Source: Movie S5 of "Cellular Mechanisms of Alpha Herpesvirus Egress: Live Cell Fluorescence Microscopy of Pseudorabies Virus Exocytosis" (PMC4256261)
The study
The authors use live TIRF microscopy, which images only near the coverslip-facing plasma membrane, to study how new pseudorabies virus (PRV) particles leave PK15 pig kidney epithelial cells.

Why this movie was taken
It is part of a survey of cellular Rab GTPases. Cells were transduced with adenovirus vectors expressing one mCherry-tagged Rab (red), infected about 18 h later with PRV 486, and imaged 4.5–5 h after infection. PRV 486 carries gM-pHluorin (green), a viral envelope glycoprotein with a pH-sensitive GFP that is dim in acidic compartments and bright at neutral pH, such as outside the cell. Capsids are not labelled. The file covers Rab3a, Rab27a, Rab5a and Rab7a, apparently as successive clips in that order (the last frame is labelled Rab7a; the first label is hard to read). Each clip is a different cell, so jumps between clips are not biological. Printed text gives the colours. Frame interval and scale are not stated for this movie.

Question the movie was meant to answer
What does each red Rab signal do at the place and time of a green exocytosis event, if anything?

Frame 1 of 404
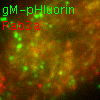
An infected PK15 cell is making pseudorabies virus and exporting it through its own secretory machinery. Other work shows that capsids acquire their envelope, including glycoprotein gM, by budding into trans-Golgi or endosome-derived membranes. The virion then travels inside a transport vesicle that must fuse with the plasma membrane to release it. Rab GTPases recruit the motors, tethers and fusion factors for such trips, and Rab3a normally serves regulated secretion, on synaptic and dense-core vesicles. The clip asks whether mCherry-Rab3a rides on a virus-carrying vesicle and disperses when it fuses. Fusion should show as sudden gM-pHluorin brightening, as the acidic lumen meets neutral medium.

At 4.5–5 h the cell already holds many compact gM-pHluorin puncta near its adherent membrane. The brightest are probably particles already released and still stuck to the surface, though a single frame cannot exclude gM in less acidic compartments. Rab3a is mostly diffuse or in broad patches, which may be cytosolic protein or membrane close to the coverslip, with a few discrete puncta near the cell margin. Most bright gM puncta lack a matching Rab3a spot; one near the ventral interior overlaps Rab3a signal, but over a high background. No exocytosis can be identified yet.

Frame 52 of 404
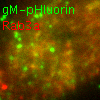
The cell has very probably just exocytosed a virus particle. A bright, compact gM-pHluorin spot appears in the ventral interior at frame 50 and is nearly at full strength by frame 51, with no visible approach track. This fits an acidic transport vesicle fusing and exposing its lumen to neutral medium; a bright vesicle arriving from deeper in the cell should brighten more slowly, though it is not excluded. Whether the signal stays compact, as a virion stuck to the membrane would, or spreads as free gM cannot yet be judged.

Rab3a forms no distinct spot there before or with the brightening, though its diffuse background could hide a few molecules. Its discrete structures behave independently: those at the margin move and regroup, and one in the interior brightens around frame 28 and then fades without a gM flash. Most older gM puncta stay put, supporting surface-attached particles. The spot that overlapped Rab3a also stays in place but loses about half its gM signal by frame 33, without any Rab3a punctum forming or dispersing on it, so that overlap is weak evidence for Rab3a-driven egress.

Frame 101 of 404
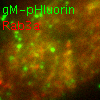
The newly exocytosed particle is most likely staying attached to the outside of the cell. Its gM-pHluorin spot stays bright, compact and almost stationary, and its width does not grow, whereas free gM delivered into the plasma membrane should have spread out. Its centre is saturated, so slight dimming would be missed, but prompt re-acidification by endocytosis is unlikely. A light particle, which PRV also releases and which keeps gM punctate without a capsid (PMC4959669), would look the same. No further lasting exocytosis event appears.

Rab3a gathers at no point on this particle. Its own membranes keep turning over: a punctum brightens in the ventral interior, close to but distinct from gM spots, then weakens without those spots brightening, and the strongest peripheral punctum leaves. One encounter is suggestive. At frames 75–78 a Rab3a punctum flares right beside the gM spot that overlapped Rab3a at the start, then vanishes, and that long-stationary gM spot sets off, travels away and is gone by frame 86. This spot was therefore probably a carrier inside the cell rather than a particle on its surface; whether Rab3a had any part in its departure is a guess. A second gM spot moves along the periphery over frames 76–88. This cell still gives no evidence linking Rab3a to viral fusion.

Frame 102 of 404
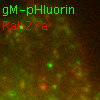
This is a different PK15 cell, now expressing mCherry-Rab27a, so nothing that differs from the Rab3a cell is a response over time. In other secretory cells, Rab27a recruits Slp-family and Munc13-4 effectors that dock granules, lysosome-related organelles and multivesicular bodies at the plasma membrane. It has also been implicated in herpes simplex virus 1 egress from oligodendroglial cells, so it is a plausible Rab for a virus-carrying vesicle.

The cell holds fewer bright gM-pHluorin puncta than the last one. A compact one in the ventral interior has no distinct Rab27a spot and is probably a particle already released, while the strongest Rab27a punctum nearby shows little gM. That does not exclude virus inside, because an acidic lumen would keep gM dim. Several fainter spots, in the interior and toward the margin, carry both signals, possibly shared carriers or chance overlap on diffuse background. Whether any Rab27a structure brightens in gM and then disperses must await later frames.

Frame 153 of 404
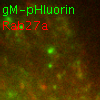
The cell very probably exocytosed two loads of gM during this interval. The clearer event comes last: in the ventral interior, a bright gM-pHluorin spot appears at frame 151 and is at full strength by 152, from almost nothing, as expected when an acidic vesicle opens to neutral medium. The earlier event, at frames 138–139 and farther from the older particle, is just as abrupt but broader, and it begins to dim about ten frames later. Some of its gM may be spreading into the plasma membrane, although movement out of the TIRF layer could look similar.

Rab27a forms no distinct spot at the clearer site just before or at the brightening. A faint Rab27a punctum lay close by at the start but vanished well before the flash, so a link is unlikely. At the earlier site, between the printed labels, a weak Rab27a rise begins together with the gM flash and is gone within about ten frames. A carrier bearing Rab27a should show it before fusion, so this is at most a faint, late recruitment or a chance overlap. The strongest Rab27a punctum stays in place, weakening somewhat without a gM flash, and the older gM particle remains stationary while dimming, consistent with surface attachment and some bleaching.

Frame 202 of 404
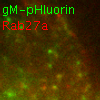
The newly exocytosed gM separates into two parts. The glow around the spot fades gradually, losing most of its strength over about 20 frames, while a compact core stays in place and dims more slowly. The lost fraction was probably free gM from the vesicle membrane diffusing into the plasma membrane, and the core is probably a virus particle held on the cell surface. The older particle dims by roughly a quarter without moving, so bleaching probably contributes to both declines.

The cell very probably makes another fusion deeper in the ventral interior at frame 168: a gM-pHluorin spot reaches full brightness within a single frame, then loses about half its signal by frame 185 while a compact remnant persists. This one lies right beside a Rab27a punctum that has been there since the clip began. The punctum does not brighten beforehand or disperse at the flash; it only dims slowly and partly recovers. It is therefore more likely a neighbouring, stable Rab27a membrane than the carrier's own coat, although at this separation a link cannot be excluded.

Rab27a forms no distinct punctum on the older core. The strong Rab27a punctum swells briefly around frame 168, then weakens without a gM flash of its own, and another appears near the margin and fades. Two dual-signal puncta remain nearly stationary, possibly docked carriers or endosomes.

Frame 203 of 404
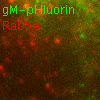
This is another PK15 cell, now expressing mCherry-Rab5a, so its differences from the Rab27a cell are not a response over time. Rab5a normally works on the inbound route: on early endosomes it recruits tethers such as EEA1 and the lipid kinase Vps34 to drive endosome fusion. It could still meet gM, because infected cells retrieve envelope glycoproteins from their surface, and other work on herpes simplex virus implicates endocytic membranes and Rab5 in envelopment.

Here Rab5a marks many compact puncta, some in short rows, as expected for early endosomes near the ventral membrane. Most show little gM-pHluorin, although their mildly acidic lumen could partly hide it; a few carry mixed signal over gM-rich haze. The clearest gM spot has no distinct Rab5a punctum and may be a particle already released. No exocytosis can be judged yet. The test is whether Rab5a marks a site before gM brightens, or only afterward, which would suggest retrieval.

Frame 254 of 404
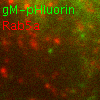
The cell has very probably just exocytosed a virus particle. A compact gM-pHluorin spot stands out in the ventral interior where the preceding sampled moment showed only background, as expected when an acidic carrier opens to neutral medium. A carrier arriving already bright is less likely but possible. The older gM spot stays in place, consistent with a particle held on the surface.

Rab5a forms no distinct punctum at the new site before or at the brightening. Its nearest endosomes sit a short distance away and neither move onto the site nor disperse, so this event gives no sign that the carrier bore Rab5a, although a few molecules could be missed. Whether Rab5a comes later to retrieve gM remains open.

The Rab5a endosomes mostly hold position while shifting slowly. Near one edge of the view, a bright punctum gradually closes on its neighbour. This could precede the tethering and fusion Rab5 promotes elsewhere, but the two remain distinguishable.

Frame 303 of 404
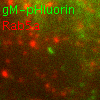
The cell may have added a second gM load at the site that lit up just before, beside the bright Rab5a endosomes. The gM-pHluorin there keeps climbing slowly after its first appearance, then steps up again around frames 260–262 as the spot turns rod-like, and afterwards keeps most of its brightness while its long axis tilts slightly. Two adjacent particles, from a second fusion at almost the same place or from one carrier, could produce this shape; other work finds that PRV leaves PK15 cells mainly as single particles (PMC10883806), which makes a shared carrier the less expected of the two. An elongated gM-bearing membrane settling against the coverslip would look similar and would also explain the slow climb. Free gM should have spread away instead. The older gM spot holds its position and flickers without a net loss.

Rab5a forms no punctum on the brightening site before, during or after the change, and the nearest endosomes barely shift, so there is no sign of Rab5a-marked delivery or prompt retrieval of gM.

The endosomes remodel independently. The closing pair becomes a single bright punctum, a diffuse structure nearby condenses to more than twice its brightness, and another punctum emerges in the gM-rich side of the view. These fit endosome fusion or clustering, although stacking below the resolution limit or movement toward the membrane could also explain them.

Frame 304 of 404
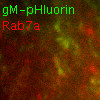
This is another PK15 cell, now expressing mCherry-Rab7a, so its differences from the Rab5a cell are not a response over time. Rab7a normally serves the degradative route: on late endosomes and lysosomes it recruits RILP and FYCO1 to engage motors, and works with the HOPS tether to drive fusion. It would be an unexpected Rab on an outgoing virus carrier, although lysosome-related organelles can be exocytosed.

Rab7a is mostly diffuse here, probably cytosolic or overexpressed protein, with a few broad patches that may be late endosomes near the ventral membrane. These show little gM-pHluorin, but a strongly acidic lumen would hide it. The cell's gM lies mainly in irregular, elongated patches rather than compact virion-like spots, perhaps plasma membrane folds or less acidic tubular membranes. Some carry mixed signal, but over a high Rab7a background, so shared membrane is uncertain. No exocytosis can be judged yet; the test is whether a Rab7a structure precedes a sudden gM flash.

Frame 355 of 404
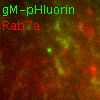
The cell has probably just exocytosed a virus particle: a compact, intense gM-pHluorin spot appears beside the elongated gM patches, where only background stood before. It is far sharper and brighter than those patches, as expected of gM concentrated in a virion newly exposed to neutral medium. It does not flash on at once, however. It starts at frame 351, takes about two frames to reach half its strength and is still climbing at 355, without changing place. In other work PRV and HSV-1 particles brighten abruptly at fusion (PMC10883806), so here a slowly neutralising lumen, a narrow fusion pore or a particle settling toward the coverslip may add to the signal, and a bright carrier arriving from deeper in the cell remains a real alternative.

Rab7a forms no distinct punctum at the site before or during the brightening, though its diffuse background could hide a few molecules. Its membranes remodel elsewhere without gM flashes. One punctum brightens and disappears early, another condenses into a bright, nearly stationary spot, and part of a broad patch extends onto a faint gM-bearing spot. These are probably late endosomes moving or clustering near the membrane; the last could be contact or chance overlap.

The gM patches barely change, which favours stable plasma membrane folds or adhesion-associated contours over mobile tubular carriers.

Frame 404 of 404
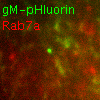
The cell most likely keeps the new gM-bearing particle attached to its surface. The gM-pHluorin spot finishes brightening, then stays bright, compact and nearly stationary to the end, which argues against both spreading of free gM and prompt re-acidification after uptake, though its saturated centre would hide slight dimming. A light particle or a stable gM cluster without a capsid remains possible.

Rab7a does not gather at the particle afterward. A Rab7a punctum emerges late, well away from it, and shifts slightly without a gM flash, while the bright punctum across the cell stretches and weakens. These are probably late endosomes or lysosomes entering, leaving or reshaping near the membrane. One gM patch becomes rounder and somewhat brighter at one end, so the patches are not wholly static, but this lacks the sharpness of a fusion event.

Across the four cells, no clear gM flash was preceded by a gathering Rab3a, Rab27a, Rab5a or Rab7a punctum that then dispersed. The nearest case is a Rab27a punctum lying right beside one flash, which was there long before and stayed afterward. That argues against these Rabs marking virus carriers at fusion, although events are few and diffuse tagged protein could hide weak recruitment.

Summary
Four infected PK15 cells export pseudorabies virus through their secretory machinery. Other work shows that virions acquire their gM-bearing envelope at internal membranes and travel in acidic carriers, which fuse with the plasma membrane. Fusion should neutralise the lumen and make gM-pHluorin flash. The frame interval is not given, so times are frame numbers.

The Rab3a cell very probably exocytosed a particle at frames 50–51, and its gM stayed compact to frame 101. The Rab27a cell gave three abrupt events, at frames 138–139, 151–152 and 168; the second lost its surrounding glow over about 20 frames but kept a core, and the third lost about half its signal. The Rab5a cell gave one event at frame 252, whose gM kept climbing and became rod-like around frames 260–262. The Rab7a cell gave one from frame 351, which took about ten frames to brighten and was still bright at frame 404. The persistent spots are probably particles held on the surface. Capsids are unlabelled, so virions cannot be told from light particles, which PRV also releases (PMC4959669). Rab-bearing membranes moved, clustered or faded largely independently of these flashes.

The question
At the clear gM flashes, none of the four Rabs behaves like a carrier's own Rab: no punctum gathers at the site before fusion and then disperses with it. In Movie S3 of the same study, Rab6a, Rab8a and Rab11a do exactly that, sitting at the site for tens of frames before the flash and leaving soon after it, so such behaviour would have been visible here. Frames 50–101 show its absence for Rab3a, 151–202 for Rab27a, 252–303 for Rab5a, and 351–404 for Rab7a. The Rab5a case is the easiest to read, because its endosomes are well resolved yet remain apart from the gM site. Two Rab27a observations are less clean: a weak rise that begins only with the gM flash at frame 139 and soon goes, and a stable punctum right beside the flash at frame 168 that neither gathers beforehand nor disperses. Later work from averaged PK15 events agrees that Rab3a and Rab27a are not associated with exocytosis of gM (PMC4959669).

The movie answers partly. Each Rab has only one to three events, the slow brightening in the Rab5a and Rab7a cells makes fusion there less certain, and diffuse Rab3a and Rab7a could mask weak recruitment. Absence of colocalisation also does not exclude a Rab acting earlier in transport.

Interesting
First, in the Rab27a cell (frames 151–202), gM separates into a fading glow and a lasting core. The carrier membrane probably delivers free gM alongside a particle, which then stays tethered. Confidence is moderate, since capsids are unseen and bleaching contributes: an older particle dims by about a quarter over the same time. A capsid label, brief acid washes and fast imaging of the spreading signal would test it.

Second, the gM site in the Rab5a cell climbs slowly and becomes rod-like (frames 252–303). One carrier may have held two virions, or two carriers may have fused at the same place. Confidence is low, because an elongated membrane would look similar, and other work finds mostly single-particle release and no preferred sites for PRV in PK15 cells (PMC10883806). Capsid-labelled virus with correlative electron microscopy could decide, and mapping many fusions would test for hot spots.

Third, Rab5a endosomes merge or cluster and brighten by frame 303. Fusion may be enhanced by excess Rab5a or by infection. I am fairly sure of the coalescence but unsure of its cause. Endogenously tagged Rab5a in infected and uninfected cells, with a content-mixing assay, would separate these explanations.

